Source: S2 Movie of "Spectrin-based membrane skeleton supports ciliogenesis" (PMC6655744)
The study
The authors use genome editing to put human disease-associated spectrin mutations into the worm's own spectrin genes, then examine cell shape, development and other features of these animals.

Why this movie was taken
It is part of the description of embryonic elongation, the stage when actomyosin-based forces turn a ball of cells into a long worm shape. One live embryo carries alpha-spectrin SPC-1 with the L268P change (matching human L260P, linked to hereditary elliptocytosis), tagged with GFP at its C terminus at the endogenous gene. A companion movie shows SPC-1::GFP without the mutation. Single panel, spinning disk confocal fluorescence, inverted grey scale: darker means more GFP-tagged spectrin. In unmutated knock-in animals, SPC-1 is found at cell membranes. Frames are 2 min apart, with a printed clock from 0 min (comma stage) to 60 min. Scale bar 5 µm according to the matching figure; the movie caption gives none.

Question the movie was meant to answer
How do the shape and length of an embryo with this spectrin mutation change over the hour, and where is the tagged spectrin?

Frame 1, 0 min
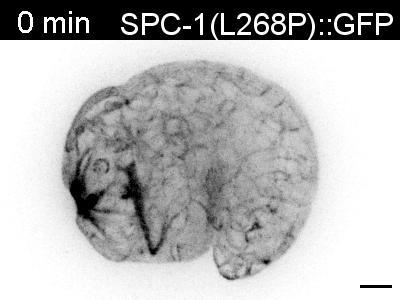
This comma-stage *C. elegans* embryo is poised to turn from a compact ball into a long worm. In normal embryos, actomyosin contraction, strongest in the lateral epidermal (seam) cells, squeezes the body around its circumference, while circumferential actin bundles in the dorsal and ventral epidermis help direct that squeeze into lengthening; later, muscle contraction drives further extension. Alpha-spectrin (SPC-1) pairs with beta-spectrins into tetramers that crosslink actin beneath the plasma membrane, and earlier work shows that embryos lacking SPC-1 elongate poorly. The L268P change tests whether one disease-type substitution disturbs this skeleton, with GFP reporting where the mutant protein goes.

The embryo is still short and broad, about 40 µm across, with a bulky head and a ventral cleft setting off the stubby tail. Mutant spectrin is present throughout, but in most of the body it forms a diffuse haze with only broken, faint cell borders, which may mean weak membrane recruitment; overlapping cell layers could also blur borders, so the unmutated companion is needed to judge. It is far denser in the head, in a patch at the nose with radiating strands and a thick V-shaped tract behind it. These are probably bundled sensory dendrites and the forming nerve ring with its ventral axons, though no neuronal marker confirms this.

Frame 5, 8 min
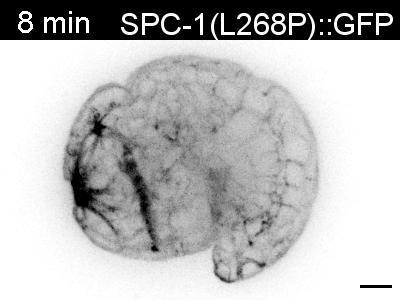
Elongation has barely begun. Over eight minutes the embryo keeps its comma shape and the tail tip gains almost no ground along the head, which is too little to call a mutant defect because early lengthening is gradual in normal embryos too. What does change is local: the groove behind the dorsal head deepens, perhaps because tension in the epidermis is uneven.

Spectrin borders now outline a ladder of cells in the posterior body, ranged along a jagged line about 6 µm beneath the outer curve and leading toward the tail. That depth makes them probably gut cells meeting at the intestinal midline rather than epidermis, though no tissue marker confirms it. Either way, the mutant protein does reach some membranes. The nerve ring candidate remains a dense band ending at a ventral point, but the other arm of the "V" fades within two minutes and may not be part of the same tract. A star-shaped spectrin focus, clear only at 8 min, sends strands toward the nose and is probably another convergence of sensory dendrites. Slight rolling of the embryo could bring both it and the ladder into focus, without new spectrin recruitment.

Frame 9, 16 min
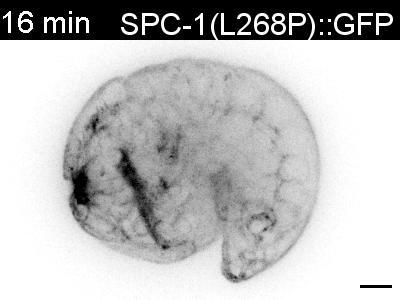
The embryo still has not lengthened measurably. The tail tip creeps forward and back by a micrometre or two, leaving no net gain along the head at 16 min, so any circumferential squeeze is not yet producing extension. The dorsal outline is smoother and the groove behind the head shallower, mainly in the last two minutes. Because the star-shaped focus and nose strands fade at the same time, the embryo has probably rolled or shifted in focus, which weakens my earlier idea of uneven epidermal tension.

The nerve ring candidate is steadier: its spectrin-rich band broadens and tilts as its ventral end moves toward the tail, splitting briefly into two tips at 12 min. This suits a bundle of neurites, but a ring seen at a changing angle would look similar.

Near the tail, patchy spectrin resolves into a small ring, possibly hindgut cell borders. The ladder of deep cells persists, though fainter by 16 min, and its jagged midline leads to this ring, as the intestine should lead to the hindgut. Some mutant spectrin therefore stays at membranes of what is probably the gut.

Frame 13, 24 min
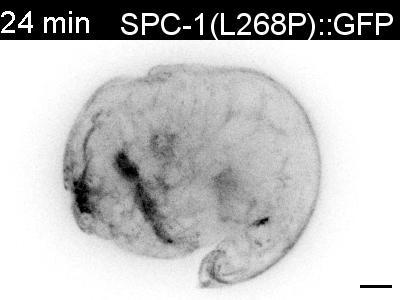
The embryo changes shape more than length: by 20 min the stubby tail has become a slender, ventrally hooked tail. At 24 min its tip lies about 3–4 µm closer to the head than at 16 min, but the 16 min tip was drawn back; compared with 12–14 min the gain is only about 1 µm. The advance is also uneven, moving forward by 20 min, slipping back at 22 and recovering by 24. The epidermis may be beginning to narrow the tail, although tail curling and rolling could account for the small gain. Spectrin traces curved lines in the hooked tail, probably folded or closely apposed epidermal membranes.

The dorsal surface buckles at 20 min, smooths, then forms a step behind the head at 24 min. This could reflect uneven tension, but the probable gut cell borders fade and return on the same timescale, which again points to rolling.

The possible hindgut ring becomes a short, dense spectrin bar from 22 min; its cells may have closed together, or the ring is now edge-on. The nerve ring candidate persists, its dorsal end now a thick, dense block, so spectrin remains concentrated there.

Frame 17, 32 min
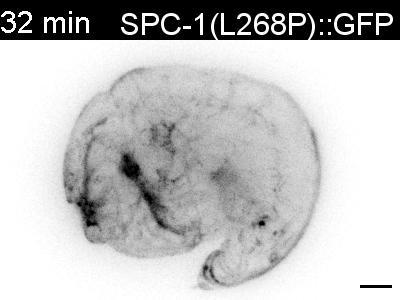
Elongation has paused: the tail tip wavers by a micrometre or two but makes no net progress along the head, and the body stays broad. At the midpoint of the hour, the epidermal squeeze is still yielding little length. This is consistent with a weakened spectrin-actin skeleton, but only the unmutated companion can show whether it is abnormal.

The dorsal step smooths at 26 min, then a notch appears about 6 µm closer to the nose and persists from 28 to 32 min. That persistence makes local bulging of the surface under uneven tension somewhat more plausible, though rolling remains possible.

The nerve ring candidate gains a thin ventral extension that bends toward the tail from 26 min onward. It resembles axons turning into the ventral nerve cord, either growing or coming into focus. Mutant spectrin also outlines a small cell cluster behind the candidate ring, while the possible hindgut bar breaks into spots at 28 min and ends as a compact focus, perhaps small membrane contacts seen in changing cross-section.

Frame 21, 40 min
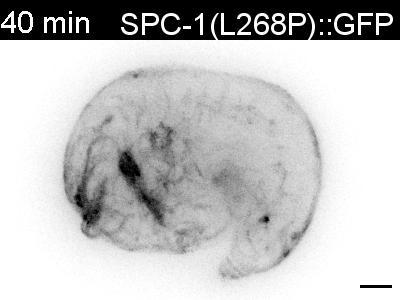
The embryo still fails to lengthen. The tail tip edges forward until 36 min, then retreats, ending about 3–4 µm behind its 32 min position. Spectrin lines in the hooked tail disappear during the retreat, so the tail has probably swung or rolled out of the focal plane rather than shortened. Early muscle twitching could cause this, but it cannot be identified here.

The notch behind the head smooths by 34 min; a spectrin-dense dorsal fold appears farther back at 36 min and flattens by 40, so the notch was not a lasting bulge. At the nose, a spectrin-outlined vesicle-like bulge about 2–3 µm wide protrudes at 36 min and is less distinct by 40, perhaps a bleb or a cell rounding outward.

The nerve ring candidate keeps its dense dorsal block but loses its tailward extension, so that extension more likely came into focus than grew. Paired strands emerge behind the nose, supporting dendrite bundles, while the possible hindgut focus persists.

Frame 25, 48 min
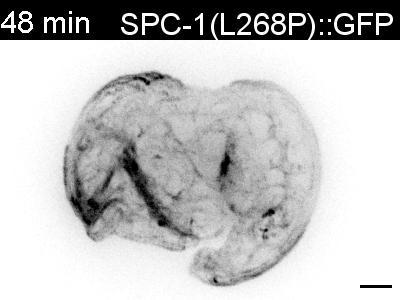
The embryo suddenly bends dorsally instead of lengthening. Shallow mid-body dips come and go until 46 min, then a dorsal indentation about 2 µm deep appears by 48 min as the surface behind the head crumples into spectrin-dense folds. This speed suggests body-wall muscle contraction, which in normal embryos starts after about 1.5-fold (PMC5371431), shortening the dorsal side and bunching slack epidermis. The whole interior changes in the same step, its borders sharpening at once, so the embryo has also rolled or come into a different focal plane. The tail tip swings forward, back and forward again, ending only near its 32 min position, so the embryo shows little durable elongation.

The new plane again shows rounded cells on both sides of a jagged line in the posterior body, probably the gut, so mutant spectrin at their borders had gone out of view rather than been lost. A dense mid-body streak, glimpsed at 44 min, returns at 48 on the ventral, inner side of the bend, about 9 µm from that line. It replaces a diffuse dense patch seen earlier at about the same place, and may be ventral nerve cord or folded ventral membranes. The possible hindgut focus opens into a cluster of spots.

The nerve ring candidate's ventral, tailward extension also comes and goes. A strand now runs from the nose to its dorsal end, probably a dendrite bundle.

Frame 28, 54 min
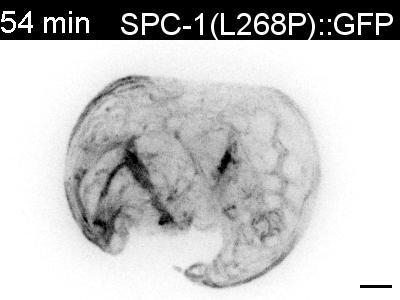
The embryo is now bending back and forth, which strengthens the case for body-wall muscle contraction. The dorsal indentation seen at 48 min relaxes only partly by 50, deepens to about 3 µm at 52 and is nearly gone at 54, so the bend is reversible rather than lasting damage. The whole embryo could also be rocking, as internal structures shift at the same times, and 2-min sampling cannot resolve single twitches.

The blunt tail tip becomes a slender point by 50 min, about 3 µm farther toward the head, then slips back about 1 µm by 54, ending as a spectrin-outlined loop with a fine tip. Some of this may be uncurling rather than lengthening, since the body remains short and broad.

By 54 min the nose swings ventrally and the underside of the head recedes, perhaps through flexing or rolling. The dendrite candidate now arches continuously into the dorsal end of the nerve ring candidate, whose tailward extension drops from view. The mid-body streak persists and tilts with the bends, so it belongs to a structure carried with the body, but its place on the ventral inner bend, apart from the jagged line of the probable gut, argues against simple gut lumen. The hindgut spots become curled outlines, suggesting membranes.

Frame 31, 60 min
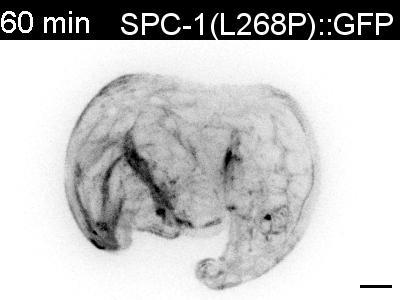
The embryo ends the hour still short and broad, about 40 µm across, so the epidermal squeeze has produced little lasting length. The tail tip has gained only about 4 µm along the head since comma stage, whereas in the companion embryo with unmutated SPC-1::GFP it gains about 18 µm and lies well beneath the head by 60 min. That single comparison supports an elongation defect, in keeping with the slow elongation after *spc-1* RNAi (PMC5371431). The slender tail slips back slightly by 58 min, then by 60 its tip draws back a further 1.5–2 µm into a rounded, spectrin-outlined curl. This looks like curling, twitching or rolling, and confirms that part of the earlier gain was not durable. Only a shallow dorsal dip returns.

From 56 min, spectrin traces a broken line from the ventral end of the nerve ring candidate along the belly toward the mid-body streak, strengthening its reading as the ventral nerve cord and raising the possibility that the streak belongs to it. Beside it, a double-outlined lobe persists under the head, probably loose epidermis. Spectrin-rich strands still converge at the nose, and the hindgut focus reappears. Mutant spectrin is densest in probable neurites, but it also clearly outlines the two-rowed posterior cells, so border recruitment is not abolished.

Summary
Epidermal actomyosin squeezes the embryo into a worm shape, and the spectrin-actin skeleton beneath the membrane helps the cells bear and transmit that force. This mutant responded weakly. It barely changed from 0 to 16 min, then its stubby tail became a slender hook by 24 min. The tail tip wavered and retreated at 40 min, moved forward again by 50 min and curled back by 60 min. The mid-body did become shallower and the ventral cleft opened, so some reshaping occurred, but the embryo never folded into a long worm. From 48 min, reversible dorsal bending and epidermal folding suggested muscle contraction, although rocking could contribute.

SPC-1(L268P) stayed densest in probable sensory dendrites and the nerve ring candidate. Cell borders came and went with the plane of view; the clearest outlined two rows of posterior cells, probably gut, and sharpened abruptly at 48 min when the embryo rolled or the focus changed. A dense mid-body streak persisted from then on.

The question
The embryo changes from a comma to a bent, thick body with a slender, curled tail. The tail tip gains only about 4 µm toward the nose in the hour (0 and 60 min), with a passing maximum of about 7 µm at 50 min. In the unmutated SPC-1::GFP companion it gains about 18 µm and comes to lie beneath the head. The mutant therefore elongates poorly, as expected from *spc-1* RNAi embryos, which elongate slowly and arrest near twofold (PMC5371431). One embryo of each kind cannot give the size of the defect. The 40 µm outline is a poor measure of length because normal embryos lengthen by folding inside the eggshell.

Mutant spectrin is concentrated in head tracts (all frames), reaches some cell borders (8, 16, 48 and 60 min) and otherwise looks diffuse. Body borders stand out from the haze less than half as strongly as in the companion during the first 8 min, but about as strongly after 48 min. Recruitment is thus not abolished; focal plane and display scaling leave open whether it is reduced.

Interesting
1. Dense spectrin at the nose and nerve ring is not peculiar to the mutant, because the unmutated companion shows it too. Neurites may retain the mutant protein, or simply pack more membrane together. Confidence is high for the pattern and low for the cause. Test with neuronal and membrane markers, normalising against unmutated SPC-1::GFP, and examine the periodic axonal lattice by super-resolution.

2. Abrupt internal movement begins about 26–28 min and continues to the end in the companion, but in the mutant strong bending appears only near 48 min and the interior is otherwise steadier. Muscle activity may be late or weak in the mutant, or the two movies may start at different ages. Since muscle-defective *unc-112(RNAi)* embryos elongate normally up to twofold (PMC5371431), weak muscle alone is unlikely to explain the early shortfall. Confidence is low to moderate. Test with fast imaging of muscle and epidermal junction markers in age-matched embryos.

3. The mid-body streak, glimpsed at 44 min and persistent from 48, lies on the ventral inner bend where a diffuse dense patch was visible from the start. It may be ventral nerve cord or folded ventral membranes brought into focus; gut lumen is less likely because the probable gut midline lies about 9 µm away. Confidence is low. Test with full z-stacks, a neuronal marker and an apical gut marker such as ERM-1, in mutant and control embryos.

